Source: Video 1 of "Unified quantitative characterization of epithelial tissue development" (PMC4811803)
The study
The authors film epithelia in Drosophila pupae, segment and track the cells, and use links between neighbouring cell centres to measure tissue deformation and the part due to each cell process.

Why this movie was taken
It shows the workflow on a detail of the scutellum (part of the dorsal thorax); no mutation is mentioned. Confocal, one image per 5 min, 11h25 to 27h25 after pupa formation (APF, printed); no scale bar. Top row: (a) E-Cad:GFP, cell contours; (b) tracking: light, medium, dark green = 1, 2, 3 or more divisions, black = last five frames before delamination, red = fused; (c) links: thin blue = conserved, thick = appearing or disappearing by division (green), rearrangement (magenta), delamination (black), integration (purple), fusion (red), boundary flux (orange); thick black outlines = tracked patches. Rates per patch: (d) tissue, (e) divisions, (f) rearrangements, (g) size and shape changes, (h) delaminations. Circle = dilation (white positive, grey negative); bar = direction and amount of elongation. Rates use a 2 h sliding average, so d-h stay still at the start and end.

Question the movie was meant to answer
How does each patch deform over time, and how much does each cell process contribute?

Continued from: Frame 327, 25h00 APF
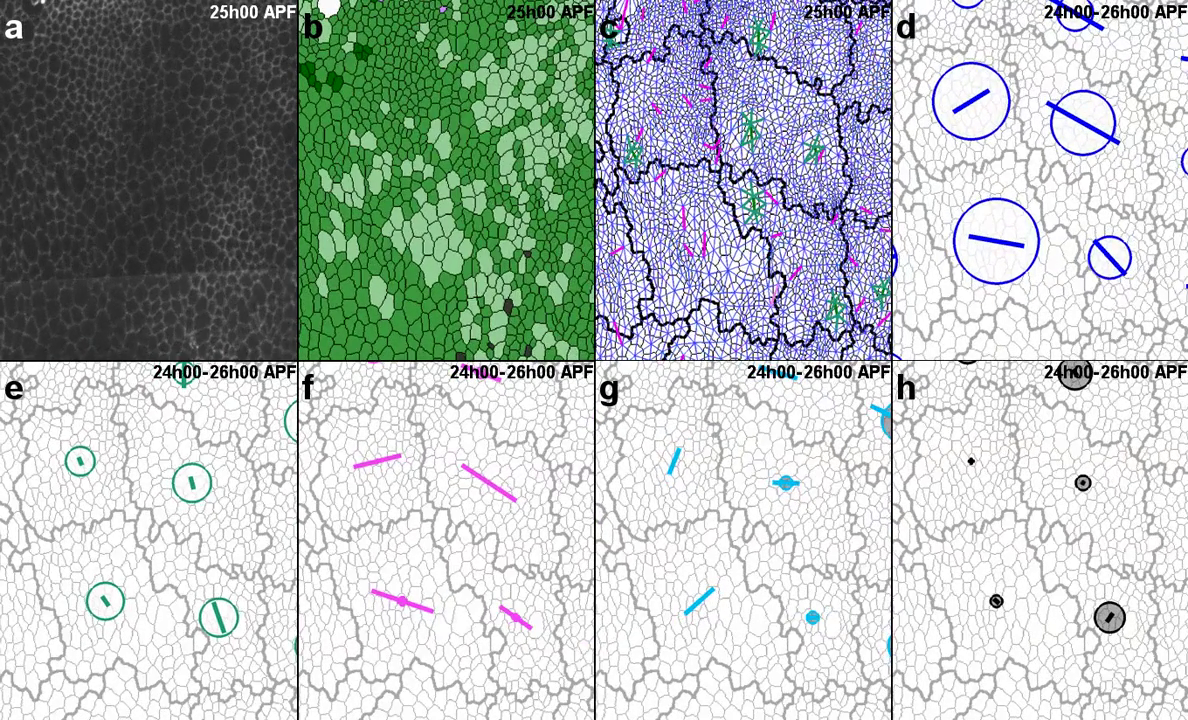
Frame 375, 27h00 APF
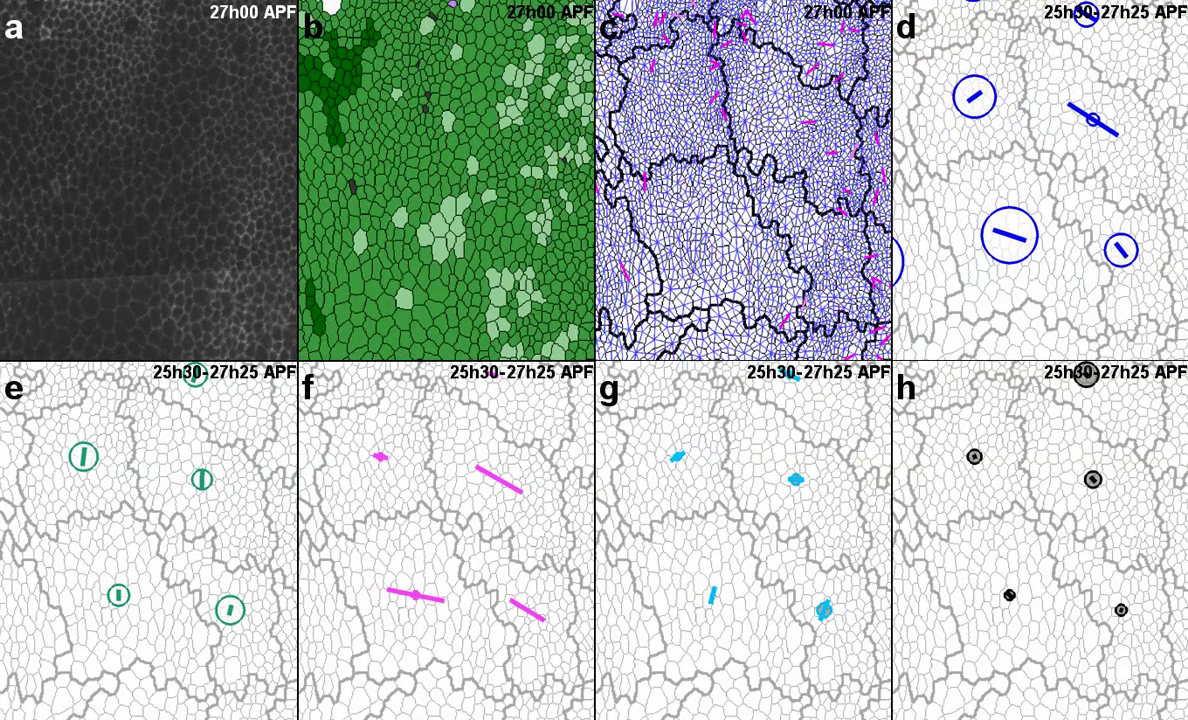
The scutellum is winding down its second division round, while a third stays mostly on the side of the first clusters. Thrice-divided cells spread through the upper corner, mainly after 25h40 APF, and a separate pair near the lower edge of the same side appears at about 25h15 and grows into a small pocket by 26h55, so proximity to that corner cannot be the only cue. The once-divided groups shrink but persist. Several cells divide at 26h50-26h55 and none at 27h00 itself, so mitosis is now intermittent.

Division still adds area near the corner but has weakened in the other main patches, and net dilation is falling with it. In the upper central patch, cell size loss and delamination cancel most of what remains, leaving almost pure elongation along the rearrangement axis. Neighbour exchange also dominates both lower patches, opposed by cell shape change. Near the corner, however, rearrangement almost vanishes and the weak tissue elongation follows shape change, so the earlier shift to neighbour exchange was local and transient there.

Delamination declines in the lower central patch but rises near the corner, possibly reflecting changing crowding or local survival cues.

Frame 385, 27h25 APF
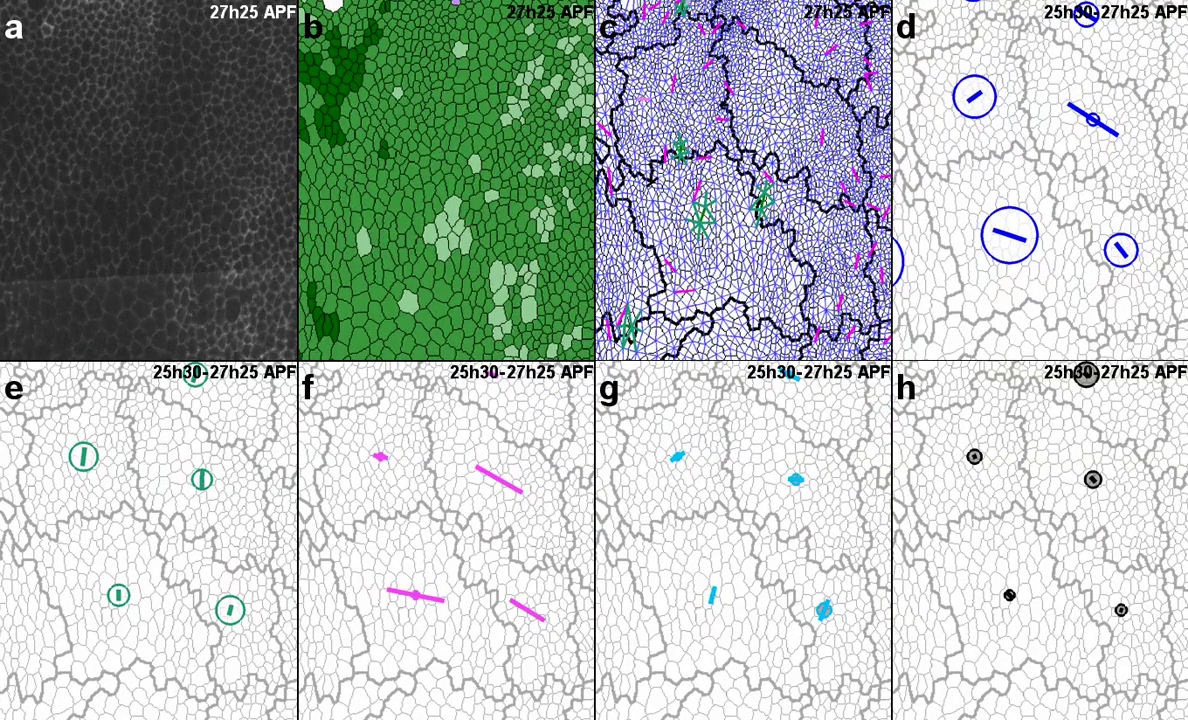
The scutellum has not finished dividing: isolated mitoses occur at every time point from 27h05 to 27h20 APF, and several occur together at 27h25, mostly around the central patches. The lack of mitosis at 27h00 was therefore a gap of a single time point, not a pause in the programme. One central once-divided cell rounds up and completes its second round, while other once-divided cells persist. The lower thrice-divided pocket enlarges, and a new third-round pair appears between the upper corner and the centre, strengthening the case for local cues or cell-by-cell differences in re-entry.

Neighbour exchanges continue throughout the mosaic, so cells keep remodelling E-cadherin junctions while they divide. The cells marked for delamination at 27h00 have left the mosaic by 27h25. No others are marked, but the movie ends too soon to identify those that would leave later.

The unchanged rates reflect the final averaging window (25h30-27h25), so they cannot show whether this late burst alters tissue deformation.

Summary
The scutellum is an epithelium joined by E-cadherin belts, so its cells can divide, change shape, exchange neighbours or leave while the sheet stays closed. At 11h25 APF it was quiet, with one mitosis. Division then spread from patchy clusters and scattered cells, and by 15h50 roughly three in five of the starting cells had divided once. As each mitosis mainly split existing apical area, cell size loss nearly cancelled the area attributed to division. By 19h00 division had faded in most patches, and cell stretching drove elongation in the lower tissue. A second round began on the side of the first clusters around 17h20, became widespread after about 21h40 and covered most of the tissue by 25h00. Patches now expanded because cell size loss no longer matched division. Neighbour exchange became the main source of elongation, while delamination, first marked at 17h05 and negligible early, removed some area. A third round began near the upper corner at about 23h45 and stayed local. Mitoses and rearrangements continued at 27h25.

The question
Partly. The movie clearly shows the direction and relative size of each process, patch by patch. At 15h50 division and cell size loss are both large but nearly cancel, leaving little dilation. At 19h00 cell shape change dominates lower-patch elongation, while division and size loss leave the upper corner contracting. At 25h00 division exceeds size loss and delamination, so the main patches expand, and rearrangement carries most elongation. At 27h25 rearrangement still dominates except near the corner. Absolute rates cannot be read without a scale, and the circles for whole tissue and delamination appear to be drawn about three times larger than those for division and cell size, so their sizes cannot be compared directly. Some patches are cut off, two-hour averaging blurs brief events, and one pupa shows no variability. Nor do these contributions establish which forces cause the deformation.

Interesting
1. Division and area become uncoupled: cell size loss balances division at 15h50 but only weakly at 25h00. The difference is clear; the cause is not. Cells may grow, flatten or be pulled between mitoses. Measuring single-cell volume and height, reducing TOR-dependent growth and severing neighbouring tissue could separate these.

2. Lower-patch elongation turns strongly between 19h00 and 25h00, while its main source changes from cell shape to neighbour exchange. I am confident of the switch. It could reflect a changed external stress or active junction remodelling. Laser cuts along both axes at each stage, combined with myosin II imaging, would test this.

3. Cells differ in division number: once-divided groups persist at 27h25 beside twice-divided cells, while third-round cells occupy an upper corner (from 23h45) and a separate lower pocket (from 25h15). The pattern is clear, but local control of cell-cycle re-entry is a guess. In the notum, Cdc25/String and Wee1/Myt1 time exit from G2 before the first division (PMC4958321). FUCCI with a *string* reporter, and clonal *string* expression, could test whether laggards wait in G2 or have left the cycle.

